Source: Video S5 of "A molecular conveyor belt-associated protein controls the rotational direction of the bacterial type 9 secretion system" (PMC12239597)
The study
The authors work on Flavobacterium johnsoniae, a rod-shaped bacterium that glides over surfaces using a rotary type 9 secretion system and adhesins carried on a cell-surface conveyor belt. They study GldJ, a conveyor belt-associated protein, and GldK, a protein of the secretion system's ring, with mutants and single-cell tracking.

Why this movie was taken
All cells lack the last eight amino acids of GldJ (GldJ ΔC8). Strains that arose spontaneously from this background carried a GldK point mutation plus changes in other genes, including G223V in an acyl carrier protein (ACP) synthase. The movie shows cells with ACP G223V combined with GldK R73S, M77L or N307S; the strain is printed at top right, and they appear to be shown one after another. Cells are on glass in a tunnel slide, filmed by phase contrast (dark rods, no fluorescent marker) at 15 frames per second. A clock in seconds is at top left; it may restart for each strain. Scale bar 5 µm.

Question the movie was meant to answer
How do individual cells of each strain behave on glass, and do the three strains differ?

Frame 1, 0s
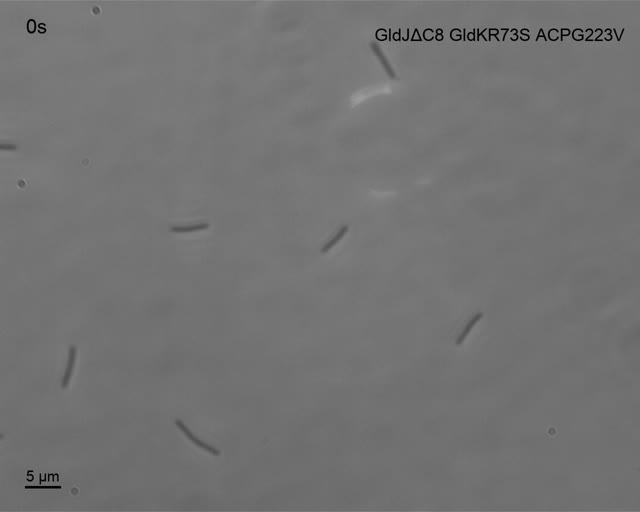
Flavobacterium johnsoniae glides without flagella or pili. From other work, proton motive force drives the GldL-GldM motor of its type 9 secretion system, which is thought to turn the periplasmic ring containing GldK and drive a conveyor belt along the cell surface. The belt carries adhesins such as SprB; when these grip glass, their movement along the belt pushes the cell forward, at about 1.7 µm/s on average in wild type [PMC8986121]. Gliding therefore needs rotation, coupling of ring to belt, secretion of adhesins, and attachment.

Here the belt-associated protein GldJ lacks its last eight residues, and the ring carries GldK R73S. ACP synthase activates the carrier protein used in fatty acid synthesis, so G223V might alter the envelope, though that is a guess. The test is whether these cells attach and travel, and whether the GldK substitution matters.

At 0 s, the R73S cells are well-separated, slender rods about 5-7.5 µm long, some gently curved, so cell shape appears broadly normal. They lie in focus along their whole length, as expected for cells resting flat near the glass; the bright arcs near the upper cells are optical marks rather than bacteria. One frame cannot show whether a cell is anchored or gliding, but the spacing means any later displacement should reflect each cell's own machinery, or fluid flow, rather than pushing by neighbours.

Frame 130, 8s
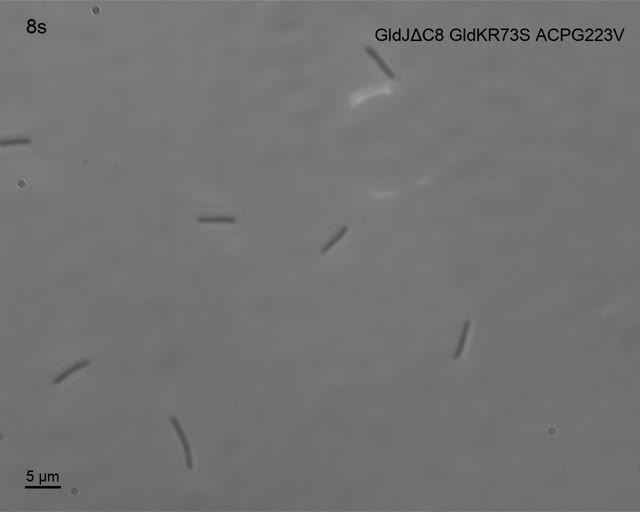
The R73S cells are attached and most have working surface motors, but they turn that drive into short moves and swings rather than sustained travel. The lower-left cell shifts about 4 µm along its long axis in 1.5 s, snaps through about 100° around one pole within a few tenths of a second, then shuttles back and forth, ending less than 1 µm from its start. The right-hand cell swings by about 100° in under a second. The mid-left cell turns through about half a circle, mostly in one sense over some 4 s, and nets about 4 µm.

The long bottom cell reverses its bow within about 0.6 s near 6 s while slipping about 1 µm along its axis. A half-turn of a curved rod about its long axis would do this, and rolling is expected if adhesins follow a helical belt.

A still cell between the mid-left and right-hand cells argues against flow, and the largest moves are too fast for thermal jiggling. Probably adhesins are exported and pulled by the belt; pivoting suggests grip near one pole, and reversals suggest successive adhesins pulling opposite ways. Whether truncated GldJ causes this poor persistence cannot be judged without controls.

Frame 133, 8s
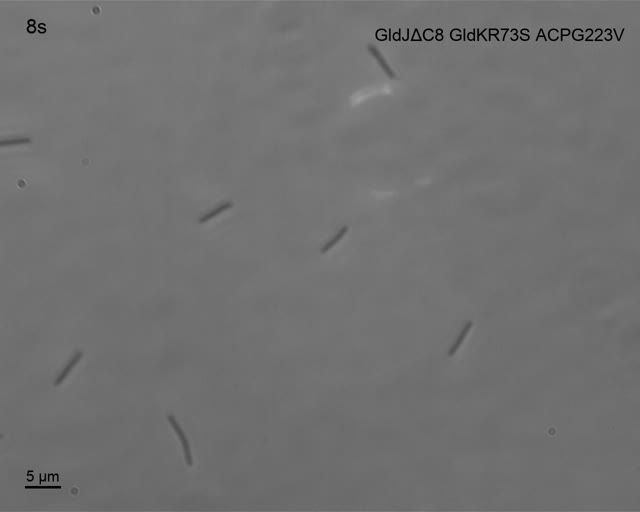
The R73S cells spend this interval, less than a second, pivoting in place rather than gliding. The mid-left cell turns by nearly 30° and the lower-left cell by about 20°, each with one pole almost fixed while the other sweeps roughly 2 µm. The right-hand cell turns about 15° in the opposite sense, mostly by moving its lower pole. These opposite turns beside the still central cell argue against flow, and suggest that each cell is held near one end.

A belt carrying adhesins bound to glass away from the anchored pole could swing the body this way, with too little grip along the rod to push it forward. However, thermal motion of a loosely tethered rod could also produce swings this size, so the evidence for active drive rests on the earlier 4 µm axial run. The lower-left cell's slight curve has also disappeared from view; a curved body rolling about its long axis, or flexing, could explain that.

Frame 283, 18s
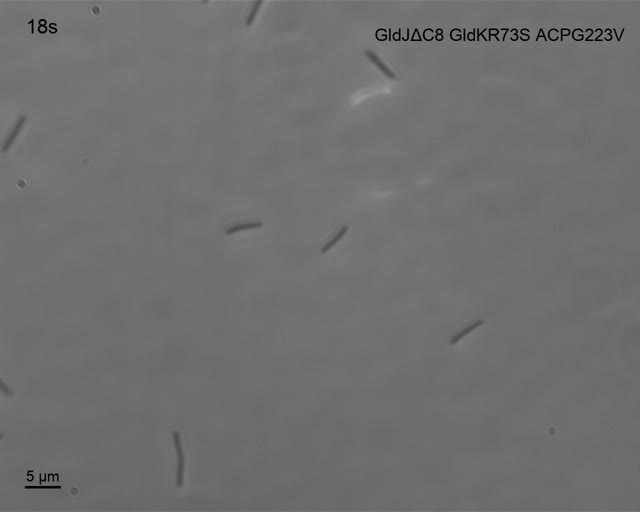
R73S cells can spin about an anchored pole and can glide persistently, so their motors are strong and the earlier short moves are not a limit. The lower-left cell first whirls through about 300° in under one second, with one pole fixed in place throughout. That is far faster than thermal rotation of a 6 µm rod, and resembles the rotation seen in other work when cells are tethered through SprB [PMC9870892]. It then lets go and advances along its long axis for more than 6 µm at about 2 µm/s, leaving the field. That is near the wild-type speed known from other work, and a still central cell argues against flow. In at least this cell, the ring, belt and adhesins must be working together despite truncated GldJ.

Other cells use drive less productively. The mid-left cell keeps turning in the same overall sense as before, about 190° net in 10 s with some reversals, and nets only 4-5 µm. The long bottom cell shuttles about 3 µm back and forth along its axis and briefly loses or reverses its bow on the way. The right-hand cell mostly swings, shifting about 1 µm. Probably the difference lies in where adhesins grip and how often that grip switches, rather than in motor speed. The central cell may be firmly stuck or unpowered; these frames cannot distinguish those.

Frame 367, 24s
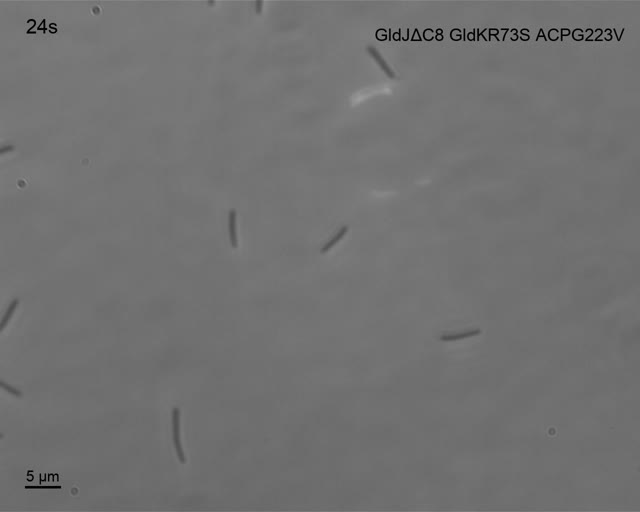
Axial gliding proves common among the R73S cells, but runs are brief and often reverse, so adhesin grip and direction, rather than lack of drive, probably limit travel. The long bottom cell advances about 4.5 µm along its axis over 5 s, fastest at first (near 1.5 µm/s), then slows and backs up about 1 µm. During the fast part its bow passes through nearly straight and reverses to the opposite side, so this cell probably rolls as it travels. The upper-left cell swings nearly 45° and then slides lengthwise about 4 µm toward the edge, while another cell below it glides into view. At the top edge, one cell enters by 3-4 µm and withdraws within a few seconds. These differing directions beside the unmoved central cell rule out bulk flow.

A reversal may mean that adhesins on oppositely moving stretches of the belt take over the grip. The mid-left cell again swings in both senses, including almost 90° within a second, with a net turn in the same sense as before, yet nets under 2 µm. The cell beside the bright arc only rocks about a fixed pole, so thermal motion could suffice there.

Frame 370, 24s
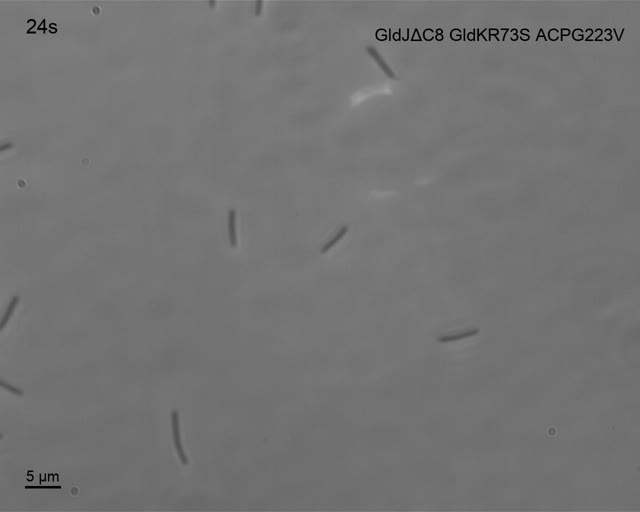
The R73S cells keep gliding through this interval, which lasts only 0.2 s, so steps of a few tenths of a micrometre are full gliding speed rather than a lull. The long bottom cell slips almost 0.4 µm along its axis, near 2 µm/s, continuing and speeding up the reversal it had already begun. The right-hand cell moves about 0.25 µm along its own axis and the upper of the two cells low on the left edge moves by a similar amount, each near 1.3 µm/s and in different directions. The central cell stays put, so bulk flow does not explain this.

The mid-left cell, which swung so strongly before, barely moves, so its turning comes in bursts. A single step this short could be thermal slack in a loosely held rod, but the bottom and right-hand cells are continuing movements already under way, which fits adhesins being carried steadily along the belt.

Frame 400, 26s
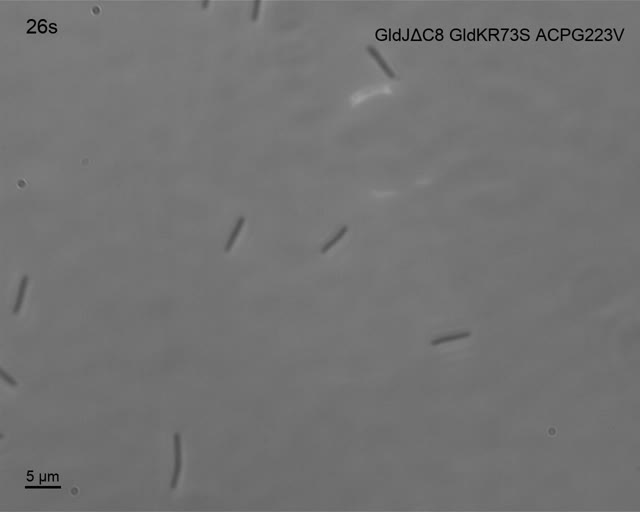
The R73S cells continue the runs already under way, and the long bottom cell rolls as it goes. It moves about 3 µm along its axis over 2 s, and its gentle curve passes through a nearly straight view to bow toward the opposite side. It made the reverse change when it ran the other way several seconds earlier. A half-turn of a curved rod about its long axis would do this; from other work, gliding *F. johnsoniae* cells rotate about their axis as SprB is carried along a helical track [PMC9870892]. Flexing is possible, but a flip of equal size during each run favours rolling, though the sense of rotation cannot be read from these views.

The upper of the two cells low on the left edge also glides about 3 µm at roughly 1.5 µm/s in the opposite sense, while the upper-left cell leaves view. The right-hand cell slips 1 µm lengthwise. The mid-left cell turns about 30°, mostly in the first second, but nets only 1 µm. The still central cell again excludes flow, so ring, belt and adhesins keep working in several cells to the end of this strain's recording.

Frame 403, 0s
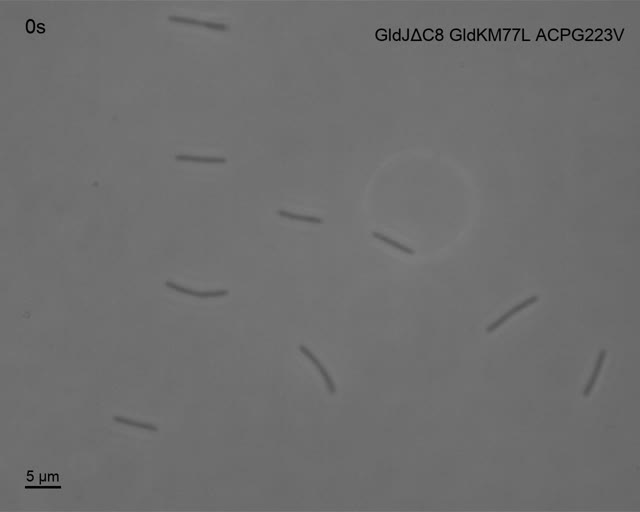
The movie has switched to a second strain, with the clock back at 0 s: the ring now carries GldK M77L, while GldJ ΔC8 and ACP synthase G223V stay the same. These are different cells, so no movement can be read across the change. M77L swaps one hydrophobic residue for another, whereas R73S removed a positive charge. The two sites are close in sequence and might affect the same part of the ring, but that is a guess.

The nine M77L cells are separate rods about 6-8.5 µm long, some clearly bowed, so gross cell shape appears intact. They look slightly longer than most R73S cells, which could reflect growth stage rather than genotype. All lie in focus along their length, as expected near the glass. Several share a similar heading, possibly from flow during loading. Whether they glide needs later frames; a bowed cell would also help reveal rolling.

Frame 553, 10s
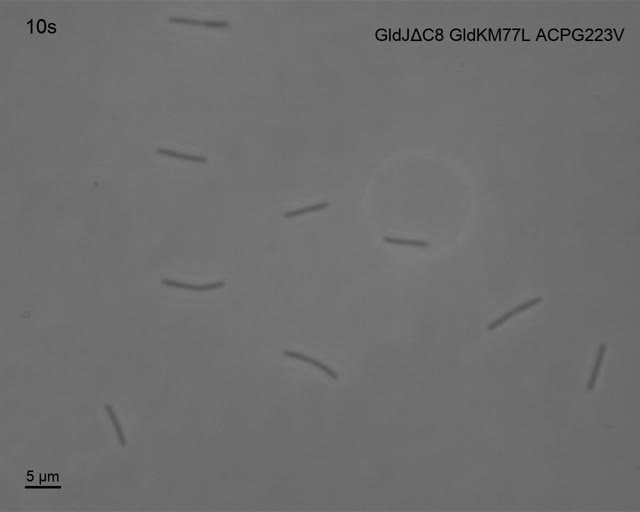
The M77L cells stay near the glass and shuttle along their own axes, but each move is soon reversed, so travel looks weaker than in R73S; over 10 s all nine stay in view and end within about 3 µm of where they began. Eight of the nine slide 2-4 µm back and forth, at up to 1-2 µm/s over a second. Their lengthwise steps tend to keep direction from one moment to the next and are mostly larger than their sideways steps. Thermal drift of a loose rod has no such memory, so probably the belt is driven but its direction switches often.

The far-right cell is clearest: it slides almost 4 µm along its axis in about 6 s, then retraces most of it. The upper-left cell slides 3 µm in about 5 s. The lower-left cell turns about 50°, mostly in the last few seconds, while its centre moves around 3 µm. The lower-central bowed cell turns almost 30°, and others swing 10-25° and often partly return; those swings could be thermal. The differing directions, and the unmoved top cell, argue against flow.

The left bowed cell keeps its bend facing one way. The lower-central one looks briefly straight, then bends the same way again, suggesting rocking or flexing. Frequent reversal could reflect adhesin grip or belt drive; these frames cannot separate them.

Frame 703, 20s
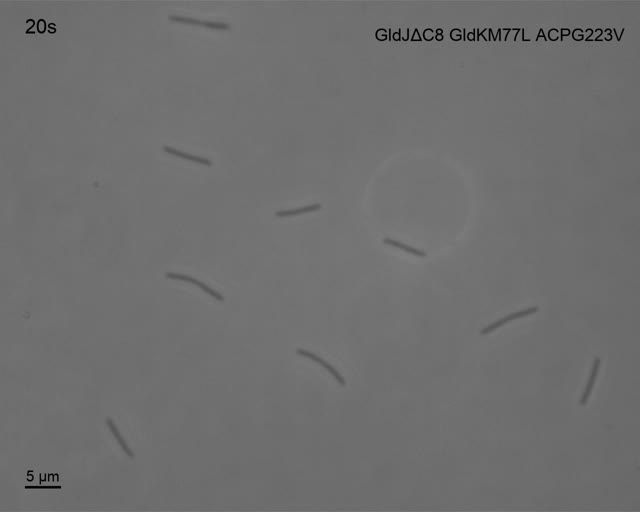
The M77L cells still move in driven bursts that are cancelled by reversals, so there is no sustained gliding: all nine stay in view over another 10 s, and most end within about 2 µm of where they began. The lower-left cell jumps about 3 µm, mostly lengthwise, in under 2 s, peaking above 2 µm/s, then drifts partway back. The cell at the ring mark runs about 3.5 µm along its axis in 2-3 s, also reaching about 2 µm/s, and then returns some of it, while the upper-left cell slides about 3 µm out and back. These speeds match R73S runs, so what M77L lacks is persistence rather than speed. Several cells also rock by 10-25° and partly return, which loosely held rods could do thermally.

The left bowed cell now reverses its bend, passing through a nearly straight shape within a few seconds and keeping the new orientation, so the earlier absence of rolling no longer holds. It gains almost no ground as it probably rolls, unlike the R73S cell whose flips accompanied runs of 3 µm or more. A belt slipping without productive grip could do this, but thermal rotation about the long axis is also fast enough. Unstable adhesin grip or frequent switching of the belt direction would both fit the short runs.

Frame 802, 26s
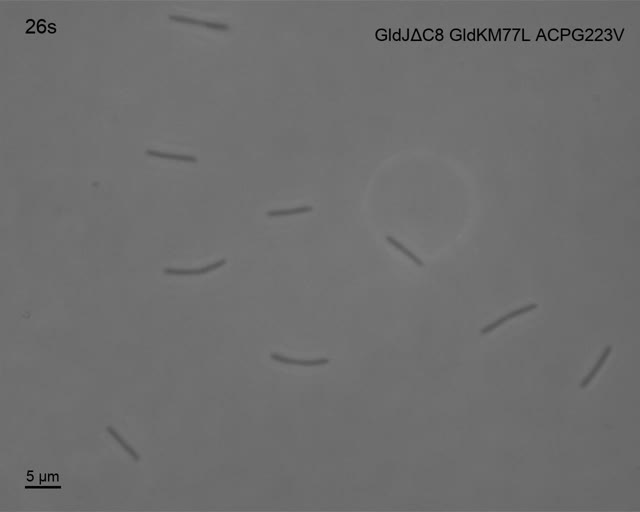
The M77L cells can apparently roll about their long axis, and here the rolling comes with short lengthwise runs. Both strongly bowed cells reverse their bend, each in roughly a second or less. The left one slides about 3 µm along its axis over 2-3 s as its earlier flip is undone, and its chord turns about 30°. The lower-central one flips a second later, in a few tenths of a second, in the middle of a 3 µm run that reaches about 2 µm/s. That full reversal makes rolling likelier than the rocking or flexing I suggested for this cell. A roll that accompanies a run, as in R73S, is what adhesins carried along a helical belt would produce, so the belt is probably turning under load.

All nine cells again remain in view without a sustained run; the far-right cell covers about 3 µm and others shuttle. The cell at the ring mark swings back and forth, then turns about 45° within the last second, fast for a free rod of its length, but a rare thermal excursion could do it. The top cell scarcely moves, probably because it is stuck, which argues against flow.

The likely picture is a working belt with intermittent or quickly reversing contact with the glass. Compared with R73S, the speed within a burst looks similar, but runs are shorter and net travel poorer.

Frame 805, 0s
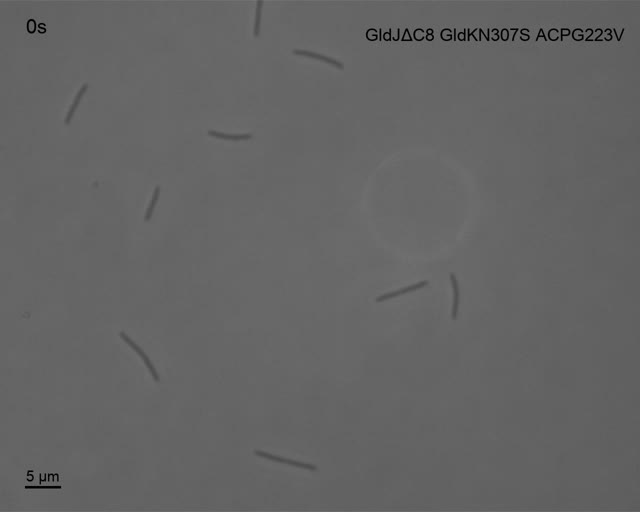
The movie now turns to the third strain, with GldK N307S in the ring and the clock back at 0 s, so these are new cells and nothing has moved yet. N307S swaps one polar, uncharged residue for a smaller one, more than 200 residues along the sequence from R73 and M77. It may therefore alter a different part of GldK, though folding could bring the sites together.

The nine N307S cells, one cut off at the top edge, are slender rods. The fully visible ones are about 5-9 µm long, several of them bowed, so growth and division look broadly intact, as in the other strains. They lie flat and in focus near the glass, with headings more varied than in M77L and so no hint of alignment by flow.

The test is whether they make micrometre-scale axial runs like R73S or mostly wobble like M77L. The bowed cells could reveal rolling, and the two cells lying about 4 µm apart could meet if either glides.

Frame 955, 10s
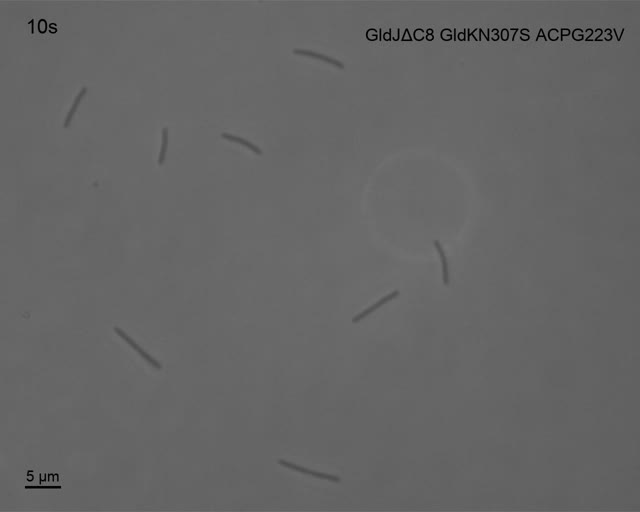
The N307S cells can glide, resembling R73S more than M77L: at least four of nine make lengthwise runs. The right bowed cell covers over 6 µm in about 3 s, near 2 µm/s, passing its neighbour without visible contact, then swings and slips back over 1 µm. That neighbour advances about 6 µm in the opposite sense at roughly 1 µm/s, the bottom cell about 5 µm after backing up slightly, and the short left cell gains 8 µm in bursts. The cell at the top edge withdraws from view more slowly.

These differing headings beside the unmoved top bowed cell exclude flow, and the run lengths and speeds are hard to explain thermally. Ring, belt and adhesins therefore probably remain coupled despite truncated GldJ, with changing grip interrupting travel.

The upper-central cell reverses its bend within about 1.5 s while it darts forward about 1.4 µm and returns, so it probably rolls but gains no ground. The lower-left cell straightens from a clear bow in the first second, almost in place. The right cell's bow passes through straight to a weak opposite bend as its run ends, then returns to the first side, which fits rolling or rocking during travel.

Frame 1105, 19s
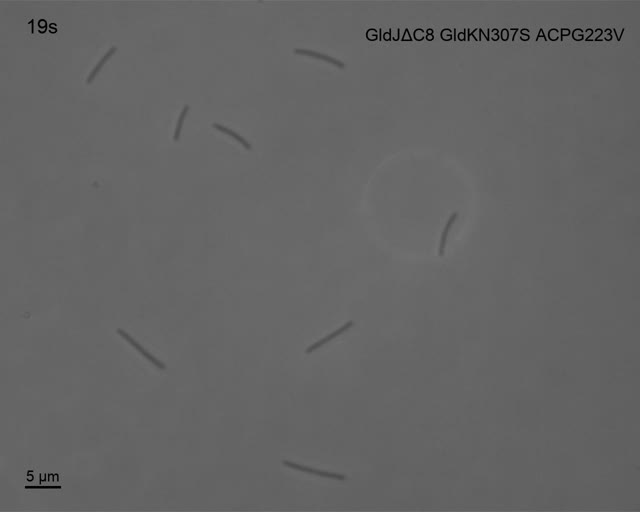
The N307S cells keep gliding, but in steps separated by pauses and reversals, which fits adhesin grip forming and failing on a belt that is still driven. The lower-central cell advances nearly 8 µm in the same direction as before: it stalls for the first second or two, moves in uneven steps, peaks near 2 µm/s late on, then stops. The upper-left cell gains about 7 µm lengthwise. The short cell beside it wavers, then covers about 5 µm in the last 3 s while swinging.

The right bowed cell reverses its bend between about 11 and 13 s with almost no advance, then runs about 6.5 µm and slips back 2 µm. A roll is likely, so rolling and forward movement need not occur together; traction may have followed the roll.

The bottom cell, a strong runner earlier, shifts under 1 µm, so motility also comes and goes within a cell. The unmoved top bowed cell still excludes flow, and N307S remains closer to R73S than to M77L.

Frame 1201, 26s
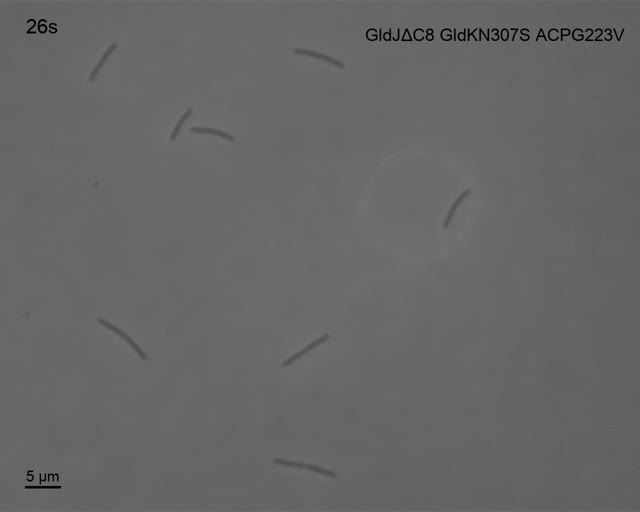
The N307S cells still have working drive at the end, but release it as single bursts followed by stops, which fits intermittent adhesin grip on a belt that keeps running. The right bowed cell moves more than 3 µm, mostly lengthwise, in about 2 s, then holds still. The lower-central cell idles for about 4 s, then glides over 3 µm along its axis. The cell beside the short one waits until the last 2 s, then advances some 3 µm while turning about 20°, stopping just short of contact. A motor that pauses could look the same.

Two cells change their bend as they move, so partial rolling probably accompanies these steps. The lower-left cell goes from nearly straight to bowed during a step of about 2 µm. The bottom cell backs up about 1.5 µm, against its earlier run, and its slight bow switches sides on the way. The unmoved top cell excludes flow.

With the shared GldJ truncation and ACP change, N307S and R73S make interrupted runs of several micrometres, whereas M77L reaches similar speeds only in shorter, quickly reversed bursts. So few cells cannot rank the strains firmly, or show whether adhesin export, grip, belt coupling or direction switching limits M77L.

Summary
*F. johnsoniae* glides when proton-driven GldL-GldM motors, by current models, rotate the secretion-system ring containing GldK and drive a belt of adhesins; adhesins gripping glass push the cell. All three strains here carry truncated GldJ and ACP synthase G223V. R73S cells swung about one pole and shuttled during the first 8 s. At about 9 s one whirled through some 300° in under a second around a fixed pole, then glided over 6 µm at about 2 µm/s and left the field; at 19-26 s others ran 3-4.5 µm, and a curved cell flipped its bend one way and then back during opposite runs, probably by rolling. M77L cells shuttled along their axes for 26 s, in bursts of up to 2 µm/s that were soon reversed, and stayed within a few micrometres; bowed cells flipped their bends, two of them during 3 µm runs. N307S cells ran 5-8 µm by 10 s, continued in steps to 19 s, and made bursts of about 3 µm by 26 s. Neighbours moved in different directions while some cells stayed put, excluding bulk flow. Drive therefore persists in all three strains, probably interrupted by changing adhesin grip or direction, most often in M77L.

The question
The movie answers it partly. Individual R73S and N307S cells glide on glass, with pauses, swings and reversals, and are hard to separate from each other. M77L cells also move under drive, but in shorter runs with little net travel. The R73S frames at 9-26 s, the N307S frames at 10-26 s and the M77L frames at 10-26 s show this contrast best. One field of about nine cells or fewer per strain, without replicates, cannot establish a ranking. This movie has no controls, but the paper's companion movies help: GldJ ΔC8 cells with ACP G223V alone are mostly pinned or jitter within about 3 µm, whereas the same GldK substitutions without the ACP change show shuttling and runs, again weakest in M77L. This points to the GldK substitutions, rather than the ACP change, as what permits gliding, with the same caution about single fields. Ring rotation direction is not visible.

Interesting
1. Rolling usually comes with lengthwise movement but need not yield travel: an R73S cell (19-26 s) and two M77L cells (22-26 s) flip their bends during runs, while an M77L cell (10-14 s) and an N307S cell (11-13 s) flip with little advance. The latter might be a belt slipping without traction, or thermal rolling. Confidence in rolling is moderate, in active drive without travel low. Filming after CCCP removes the proton motive force, with SprB labelled, would test this.

2. Motility switches within one cell: the N307S bottom cell runs about 5 µm by 10 s, shifts under 1 µm by 19 s, then backs up about 1.5 µm by 26 s. The R73S lower-left cell goes from a fast spin about one pole straight into a run. Intermittency is clear; its cause is not. Grip loss would leave labelled SprB moving during pauses, whereas a stalled motor would stop it.

3. M77L seems to lack persistence rather than speed, although its site is close to R73 and the change is chemically milder. It may switch adhesin direction more often, hold the glass less firmly or export less adhesin, or the difference may reflect sampling. Confidence is low. Rebuilt strains, replicate tracking of run length and reversal rate, surface SprB measurement and tethered-cell assays of rotation speed and direction would help.

